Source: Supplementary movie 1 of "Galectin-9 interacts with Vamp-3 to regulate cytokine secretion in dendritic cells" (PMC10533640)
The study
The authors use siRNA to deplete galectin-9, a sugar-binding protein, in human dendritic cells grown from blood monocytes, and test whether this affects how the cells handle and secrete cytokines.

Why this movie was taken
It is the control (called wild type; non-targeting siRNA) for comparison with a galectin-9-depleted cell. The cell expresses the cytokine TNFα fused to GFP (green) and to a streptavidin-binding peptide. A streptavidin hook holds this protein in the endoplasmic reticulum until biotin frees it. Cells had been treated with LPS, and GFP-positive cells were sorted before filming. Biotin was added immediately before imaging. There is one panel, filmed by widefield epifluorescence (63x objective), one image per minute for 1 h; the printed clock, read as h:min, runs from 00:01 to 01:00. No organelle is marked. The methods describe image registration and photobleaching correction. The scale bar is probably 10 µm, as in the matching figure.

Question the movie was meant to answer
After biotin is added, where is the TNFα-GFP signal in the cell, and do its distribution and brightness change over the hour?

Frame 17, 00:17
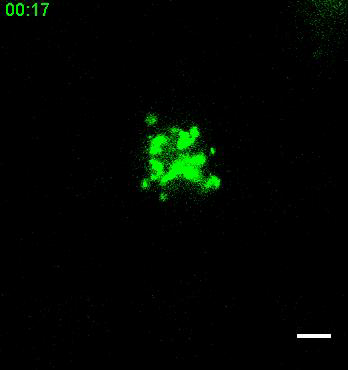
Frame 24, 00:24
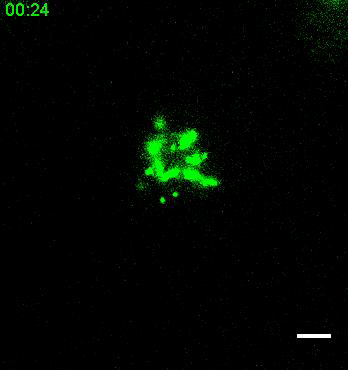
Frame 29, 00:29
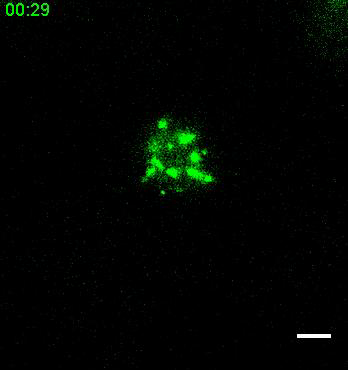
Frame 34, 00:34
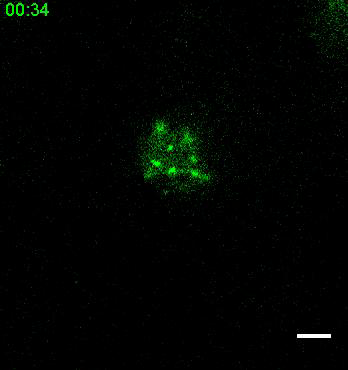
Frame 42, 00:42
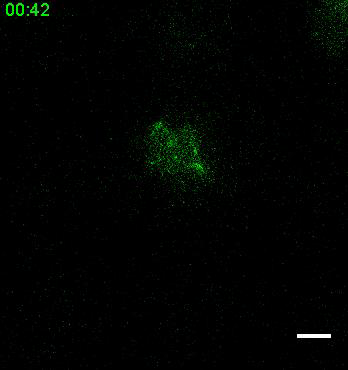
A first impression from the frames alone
The cargo-filled bodies draw inward together while they empty. Seen: the span between the upper-left and lower-right outlying bodies shortens steadily, by eye from about 2.5 scale-bar lengths at 00:16 to about 1.7 at 00:42. The lower marginal spot also creeps toward the centre between 00:22 and 00:33. The notes describe emptying in place and do not mention this. Inference: the cell may be rounding or retracting, or the Golgi elements may be gathering toward a centre, as dynein-driven clustering would do. It matters because rounding would carry bodies out of focus and could imitate cargo loss. Caveat: the lower-right body is elongated, so losing its outer tip first could also shorten the span.

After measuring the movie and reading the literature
Some outlying cargo bodies drift inward
In one control dendritic cell, most of the outlying spots of newly released TNF shift a few micrometres toward the central cluster, but the cluster keeps its overall size, and the best-tracked spot makes most of that move before it fades.

What cannot be tested comes first. The control movie is one cell with no outline, organelle or microtubule marker and no depth, so the cause of any movement is open.

After biotin, TNFα-GFP leaves the diffuse pool, fills a set of bodies by about 14-18 min, then fades. The quoted span is reproducible, 2.6 scale bars at frame 16 and 1.7 at frame 42, but the two numbers join different bodies. The lower-right structure has an outer tip and an inner part; the tip track ends at frame 33. Measured to the inner part throughout, the span falls only 14%, all before frame 28.

The core does not contract: its scale stays within about 5% of 1 without trend, though individual core bodies shift by several pixels in both directions. A synthetic 20% contraction is readily detected by the same tracker.

Of six outlying spots, five end nearer the core and one, at the lower left, moves slightly away. Only the upper-left one can be followed securely until it fades. It goes from 50 to 39 px in 12 min (about 3 µm). Its brightness fluctuates without decline during this move and falls afterwards, and synthetic fading does not shift it. Yet it had first moved outward, 45 to 50 px between frames 10 and 15, so the draw is not steady. The lower marginal spot also went out before coming in. The lower-right tip approaches its inner neighbour early, but tip measures drift by about 4 px even in a static synthetic image, and its late retraction mixes with fading.

So "the bodies draw inward together while they empty" is too broad. "Most outliers shift inward beside a core of constant size" is what is seen. For one outlier most of the move precedes fading, which argues against rounding out of focus as the reason it dims.

In the galectin-9-depleted movie, outlying spots also approach one main body although cargo is retained, and the nuclear end of the cell pulls in over the same minutes. The two share a trend but show no frame-to-frame coupling. This weakens any link to emptying and leaves retraction a serious rival without proving it.

The source paper plots mean intensity and does not measure positions. Movement of TNF RUSH cargo to the cell centre and dynein-based Golgi positioning are known. This is a modest single-cell case of a known kind. Unsaturated raw stacks with a Golgi marker and membrane dye would decide between gathering and retraction.

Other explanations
(1) Partial cell retraction or shape change dragging outliers, core unchanged: about 35%. For: the other cell visibly pulls in over similar minutes. Against: no frame-to-frame coupling there; outline invisible in the control cell, whose diffuse area mainly tracks ER emptying.
(2) Fade, display clipping and endpoint switch alone: about 10%. For: endpoint switch is shown, and tip measures drift about 4 px even in a static synthetic image. Against: UL moves without dimming and synthetic fade does not move it.
(3) Movement in depth or tilt: about 8%. For: UL changes sharpness. Against: rigid tilt should change the core too. Untestable without z.
(4) Uniform contraction or registration shrinkage: about 2%. Core scale shows no trend.
The reader's suggestion that rounding imitates cargo loss: not supported for UL's main move; not excluded for later dimming.

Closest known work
Nearest opened: PMC7390636 (passages), TNFα RUSH in mammalian lines; cargo redistributes to the perinuclear area by 20 min after biotin, in carriers without COPII coat, and earlier work on microtubule-dependent movement to the Golgi is cited. Same: TNF RUSH cargo ending centrally. Left as new: only a slow, few-micrometre approach of large outlying bodies to a constant-size core in one dendritic cell.
PMC8834581 (review, passages): dynein-based centripetal transport positions the Golgi; same candidate mechanism, not cargo-timed.
PMC12508209 (passages): cargo stays in the Golgi area, then exits exponentially; no positions.
PMC4620150 and PMC3578815: not opened, abstract openings only; dynein and the Golgi, and Rab6 and TNF in macrophages.

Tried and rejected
Rejected: whole-constellation contraction (synthetic 20% shrink would be seen); fade as cause of UL motion; registration shrinkage; diffuse area as cell outline; neighbour cell as drift test (cut by the frame). Corrected after checking: "outliers all move in" (one lower-left spot does not), "steady" (UL and the marginal spot went out first), and timing with the cell edge as evidence for retraction (no frame-to-frame coupling). Rejected as strong evidence: late LR tip retraction, marginal spot.

